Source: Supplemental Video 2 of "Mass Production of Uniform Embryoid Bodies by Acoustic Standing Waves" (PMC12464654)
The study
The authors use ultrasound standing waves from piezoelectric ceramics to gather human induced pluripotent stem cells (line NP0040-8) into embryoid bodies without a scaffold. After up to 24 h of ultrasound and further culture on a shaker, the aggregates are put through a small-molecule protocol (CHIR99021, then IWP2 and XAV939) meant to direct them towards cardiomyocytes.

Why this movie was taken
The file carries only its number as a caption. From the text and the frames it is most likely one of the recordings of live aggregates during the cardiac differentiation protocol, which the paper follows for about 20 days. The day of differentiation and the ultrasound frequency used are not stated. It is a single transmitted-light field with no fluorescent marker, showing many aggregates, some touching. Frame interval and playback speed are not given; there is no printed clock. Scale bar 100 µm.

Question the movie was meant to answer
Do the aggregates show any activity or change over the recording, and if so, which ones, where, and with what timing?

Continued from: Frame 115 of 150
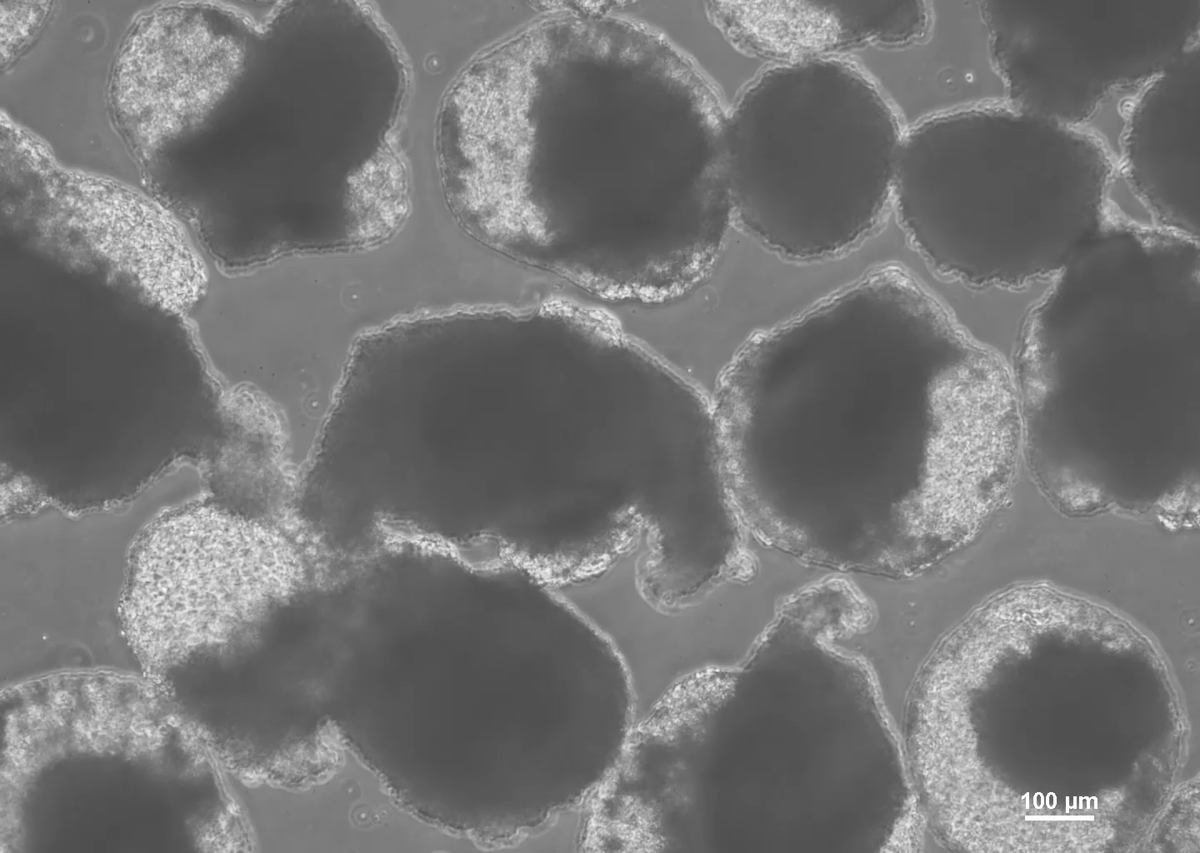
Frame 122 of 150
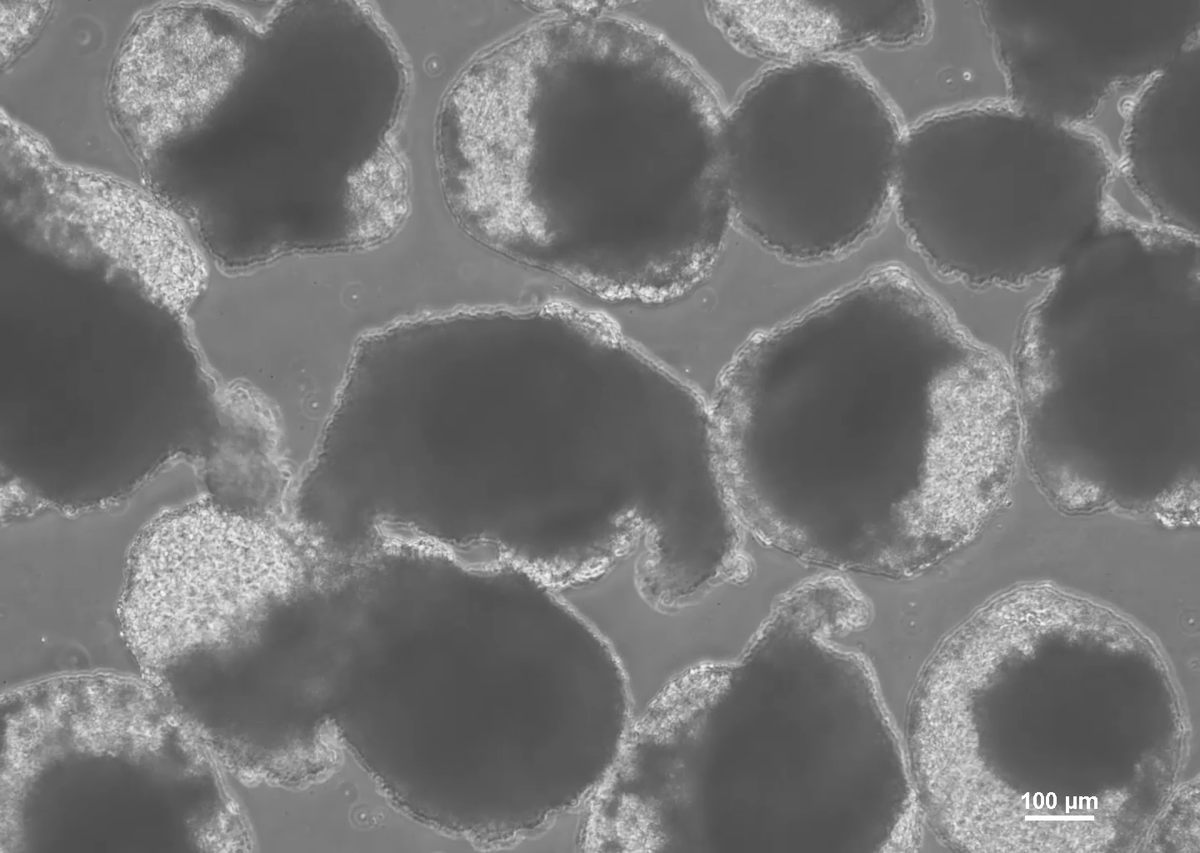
The central aggregate contracts at frames 116 to 117 and the one across the tissue bridge at frame 121, each as its own rhythm predicts. The central flank is drawn in by about 10 µm, as in earlier beats, and its lower margin is pushed several micrometres toward the aggregate below. This is the eighth beat in a cycle of slightly over 15 frames. The bridge-side contraction comes about 22 to 23 frames after the last; by frame 122 the bridge lobe has moved most of its usual 10 µm while the central body is recoiling, and the central lower corner is carried toward the bridge. This time the two bodies are five frames apart, the central one first, so neither simply triggers the other.

The hook-tipped aggregate contracts at about 115 to 116, close to its 17-frame schedule. The shelled aggregate below the large capped neighbour slides back over much of the interval, a relaxation far slower than its onset. The compact sphere beside the corner aggregate is drawn a few micrometres toward it from about 117 and flattens by about 1 µm, as it did near 56 and 87. This follows the corner body's onset by about five frames, so it may be towed, or weakly active itself. The aggregate below, the two-capped and the far-side aggregates rest.

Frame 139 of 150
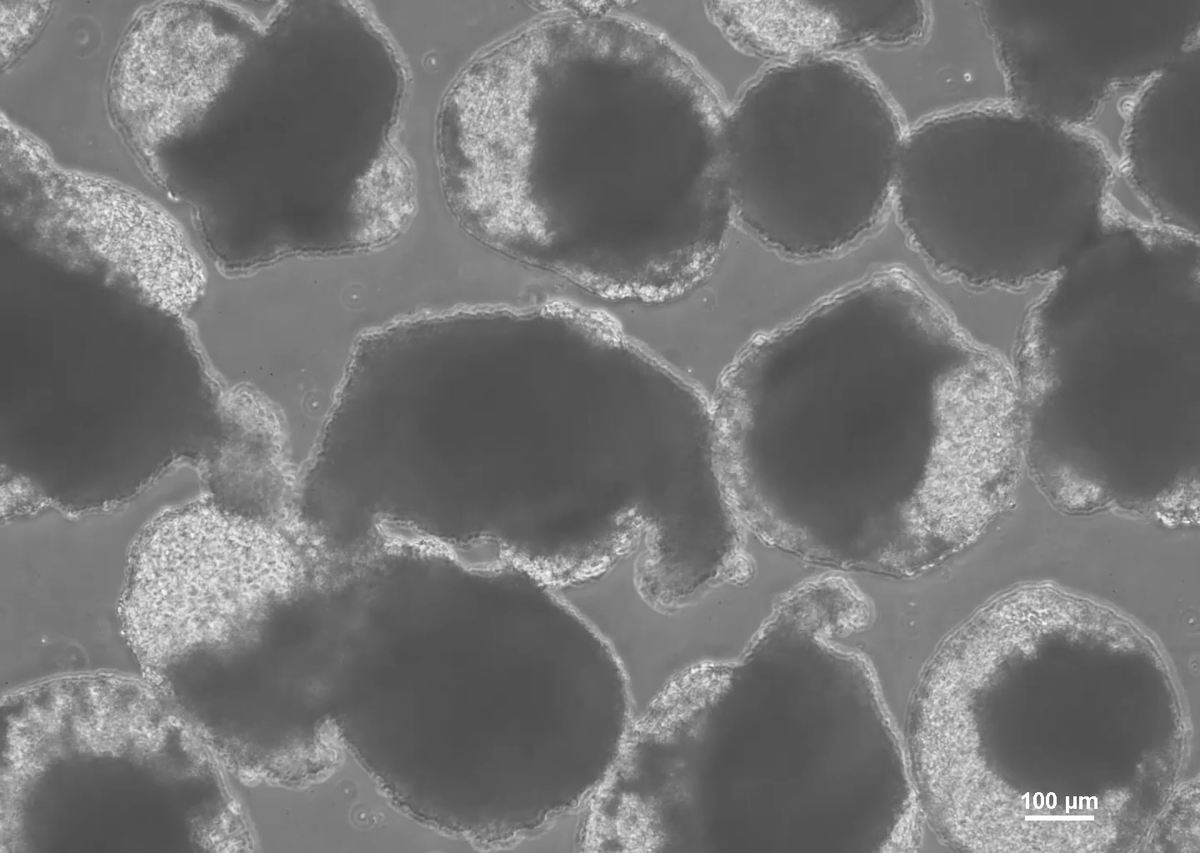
Two slow beaters contract. The two-capped aggregate rests through frame 134, then at 135 to 136 pushes its smaller cap outward by about 9 µm, reshapes its lower margin and notches the corner facing the aggregate across the bridge, all of which persists at frame 139. Onsets near 27, 62, 99 and 135 make three intervals of about 36 frames, strong evidence for one stable, slow cardiomyocyte pacemaker. The large capped neighbour contracts for a third time from about 136, with the same shift of its cap toward the far-side aggregate, 58 frames after its second contraction, so its slow cycle is less even.

The faster bodies keep their pace. The central aggregate relaxes, contracts fully again at 131 to 132 and is recoiling by 139. The aggregate below twitches at 124 to 125, and the hook-tipped one at about 132, so their lag has reached about eight frames despite contact. The aggregate across the bridge returns its margin and lobe by about 130. The partly visible aggregate touching the compact sphere shifts at about 128 and eases back from 134, its third event at 43-frame spacing. The capped aggregate above has now been quiet since about frame 62, and the aggregate beyond the large capped neighbour is still at rest.

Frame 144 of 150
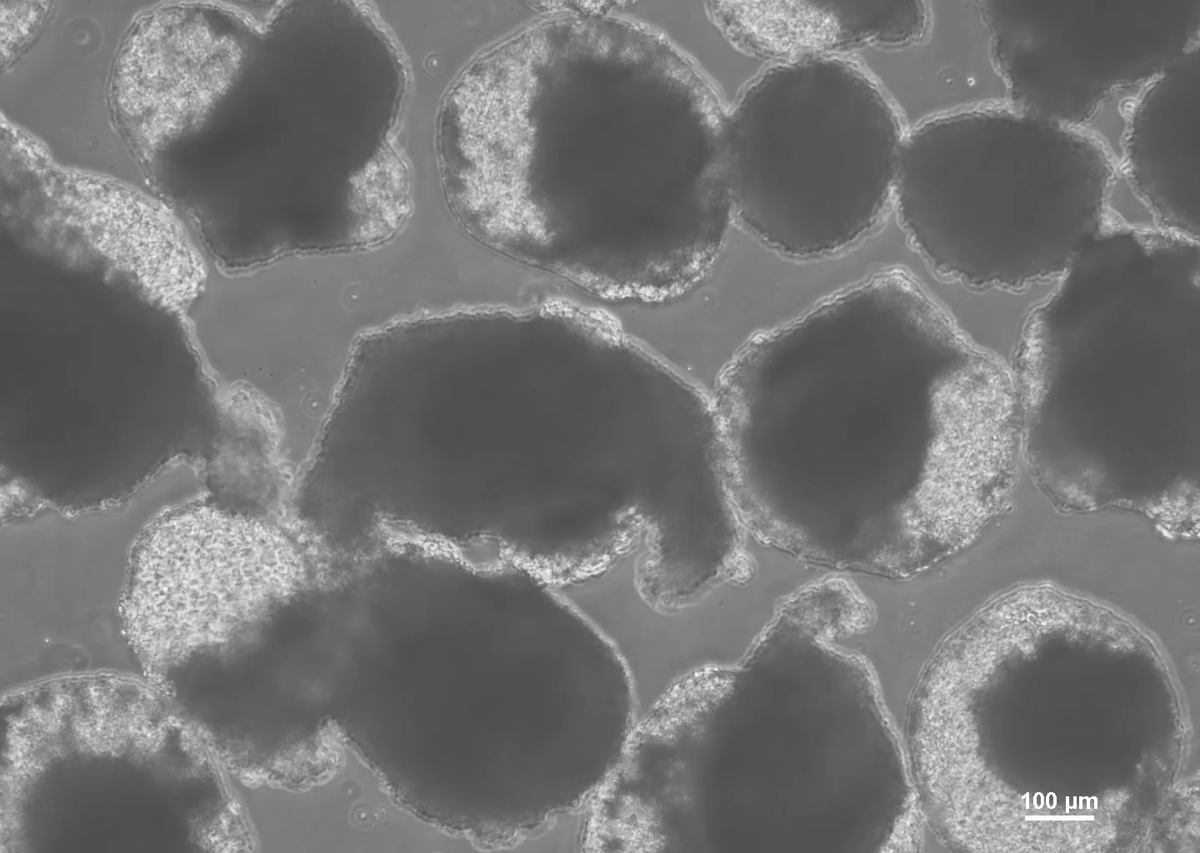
The aggregate beyond the large capped neighbour contracts for a fourth time, keeping its own slow beat. At frame 143 its dense top pulls down from the strands above and more translucent tissue shows along its flank, while dense tissue shifts by more than 15 µm over the pale patch near its lower margin; the shape holds through 144. Its onsets, near 29, 68, 107 and 143, suggest a cycle of about 38 frames. It follows the two-capped aggregate by about eight frames, as at its previous beat, after smaller lags earlier.

The large capped neighbour lets go in the same frame, its cap sliding back toward the central body and being carried down along their contact. This is much more abrupt than its earlier relaxations, so the far-side contraction probably drags it. The aggregate below twitches at 140 to 141, its ninth event at 16-frame spacing, and its neck is nearly back by 144. The corner aggregate contracts at 143, 31 frames after its last event, and the aggregate across the bridge at 144. The two-capped aggregate starts drawing its smaller cap in from 143, relaxing.

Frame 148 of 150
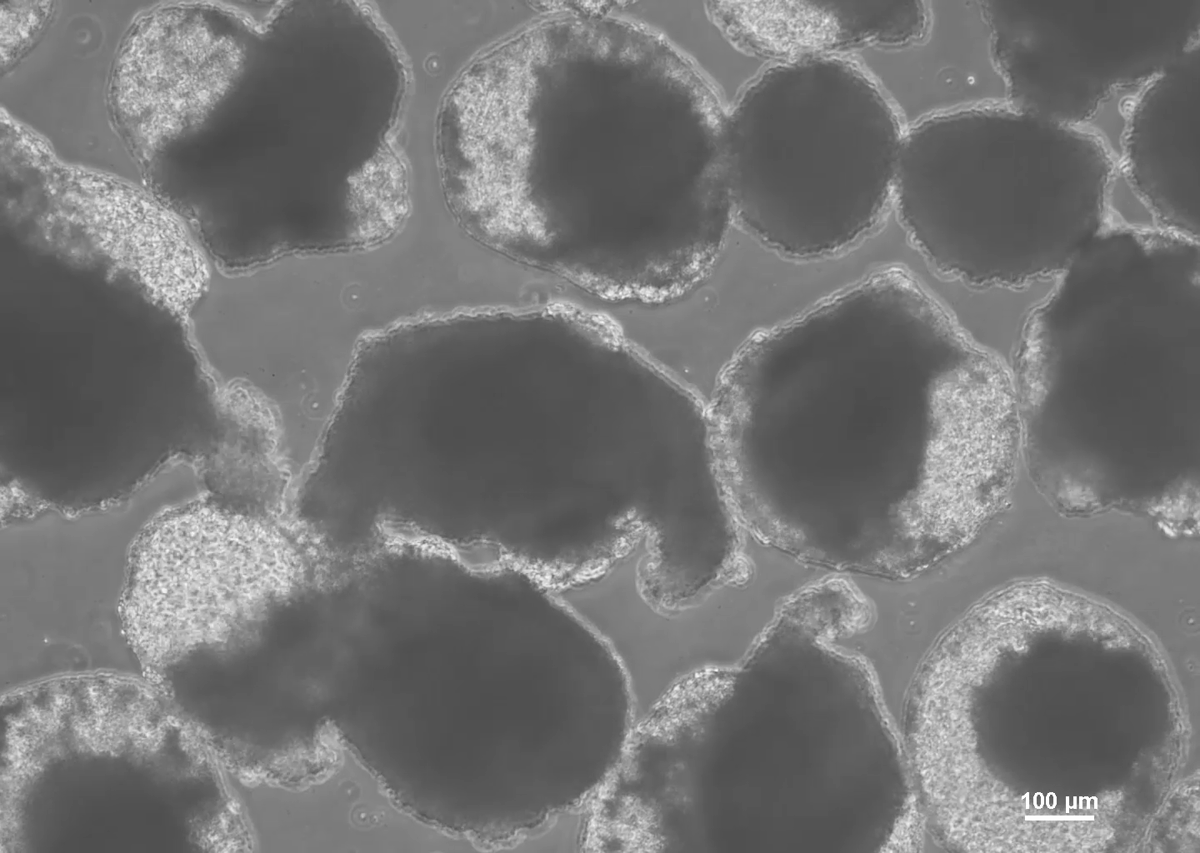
The shelled aggregate below the large capped neighbour contracts for a third time, followed by the central one. The shell blurs at frame 145, as expected of fast motion during exposure and as at frame 101, and by 148 its rim has shifted by about 5 µm toward the hook-tipped aggregate and its core edge has changed shape. Onsets near 62, 101 and 145 are 39 and 44 frames apart, so this is a slow and somewhat uneven beater. Probably cardiomyocytes in the core shorten and displace the softer shell.

The central flank is drawn in at frames 146 to 147 by about 10 µm, its tenth beat in a cycle of slightly over 15 frames. Its beats have stayed about the same size throughout, so its pacemaker and force-producing tissue have been steady. The aggregate across the bridge, which contracted at 144, remains shortened. It again precedes the central body by two to three frames, as every second bridge-side contraction has, with a lead that has grown from one frame. That slow growth fits two independent cycles near a 2:3 ratio better than firm locking.

The aggregate beyond the large capped neighbour begins to recoil at its lower margin by 148, while the two-capped one has drawn its smaller cap most of the way back.

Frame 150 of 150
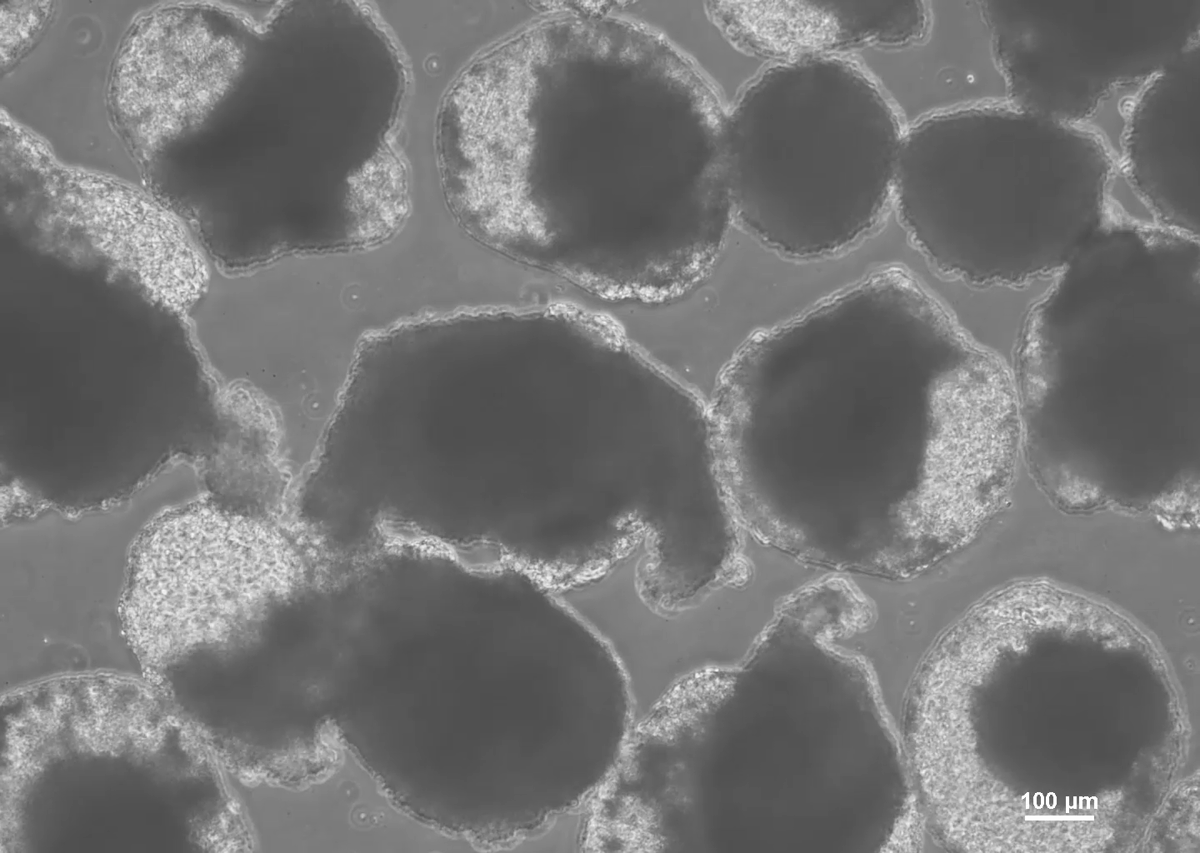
The aggregate beyond the large capped neighbour relaxes further about six frames after its latest contraction. Its dense tissue moves back by several micrometres toward the strands and compact sphere above, fastest at frames 149 to 150. Its cardiomyocytes are probably releasing tension while stretched tissue recoils, with relaxation incomplete when the recording ends. The aggregate across the bridge also starts to return at frame 150. The central aggregate stays contracted and the shelled one holds its position.

Over the recording, nearly every body in view repeats a contraction-like cycle, and most cycles are regular: about 15 frames for the central one, 16 for the one below, 17 for the hook-tipped one, 23 for the one across the bridge, 31 for the corner one, 36 for the two-capped one and 38 for the far-side one. Slower bodies repeat after about 40 to 67 frames, and the capped aggregate above stops after about frame 62. These different periods support many local pacemakers, despite mechanical pulling between touching bodies. Cardiomyocyte identity remains an inference from movement, and rates in seconds are unknown.

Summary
These human iPSC aggregates are cohesive, mixed tissues in which local contractile regions, probably cardiomyocytes, pull on softer surrounding tissue. Shortening takes one to three frames, is often held for several, and is then reversed more slowly as tension is released and tissue recoils. Nearly every body in view repeats such a cycle. The central aggregate contracts ten times (near 9, 24, 39, 54, 70, 85, 100, 116, 131 and 146), always by about 10 µm at its flank. The aggregate below twitches nine times (13, 29, 45, 61, 77, 92, 108, 124 and 140), its hook-tipped neighbour about every 17 frames from 13 to 132, and the one across the tissue bridge seven times (8, 31, 53, 75, 98, 121 and 144). The two-capped aggregate contracts near 27, 62, 99 and 135, the far-side one near 29, 68, 107 and 143, the shelled one near 62, 101 and 145, and the large capped neighbour near 11, 78 and 136. Three partly visible bodies repeat about every 31, 43 and 50 frames. The capped aggregate above contracts near 21 and 49, relaxes by about 62 or soon after, and then stays quiet. The compact spheres shift by a few micrometres with their neighbours; one flattens by about 1 µm every 31 frames, which could be towing or weak activity. Overall organisation is unchanged, so the activity is cyclic movement rather than growth or fusion.

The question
The aggregates are active, and the movie answers the question well apart from absolute rates. Most bodies contract reversibly, and most keep regular periods, from about 15 frames (central) through 16, 17, 23, 31, 36 and 38 up to about 60 (large capped neighbour). The clearest evidence is frames 9 to 18 and 24 to 33 for the central body, 8 to 17 and 31 to 40 for the bridge-side one, and 27 to 37 and 135 to 144 for the two-capped one. Separate, drifting timing argues against one shared trigger, and debris that stays almost still argues against stage motion. Beats per minute cannot be given without a frame interval. Published rates cannot supply it: cardiomyocytes made with the same inhibitors in a study using the same line gave about 9 calcium beats per minute at day 20, and 38 in monolayers at day 25 (PMC6831300). Cardiomyocyte identity is inferred from movement alone.

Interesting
Touching aggregates share force but not rhythm. The hook-tipped aggregate falls from almost no lag to about eight frames behind the one it touches, and the aggregate below from four to nine frames behind the central body resting against it. In other work, pairs of human cardiac spheroids came to beat in synchrony through mechanical coupling alone when compressed between plates (PMC8313529), so the forces passed here may be too weak or the contacts electrically uncoupled. I am confident about the timing, less about the cause. Calcium or voltage imaging across contacts, with connexin 43 staining, would test it.

The bridge-side and central bodies run close to a 2:3 ratio, and every second bridge-side contraction leads a central one, by one frame early and two to three late. Weak coupling through the bridge or coincidence could explain this; the growing lead favours coincidence. My confidence is low to moderate. A longer recording, or cutting the bridge, would decide.

The capped aggregate stops contracting after two full cycles while its neighbours continue, and the shelled one is still for 60 frames before it starts. Intermittent pacemaking or failing excitation could explain both. My confidence is low. Longer recordings with calcium imaging would show whether excitation stops or only shortening does.

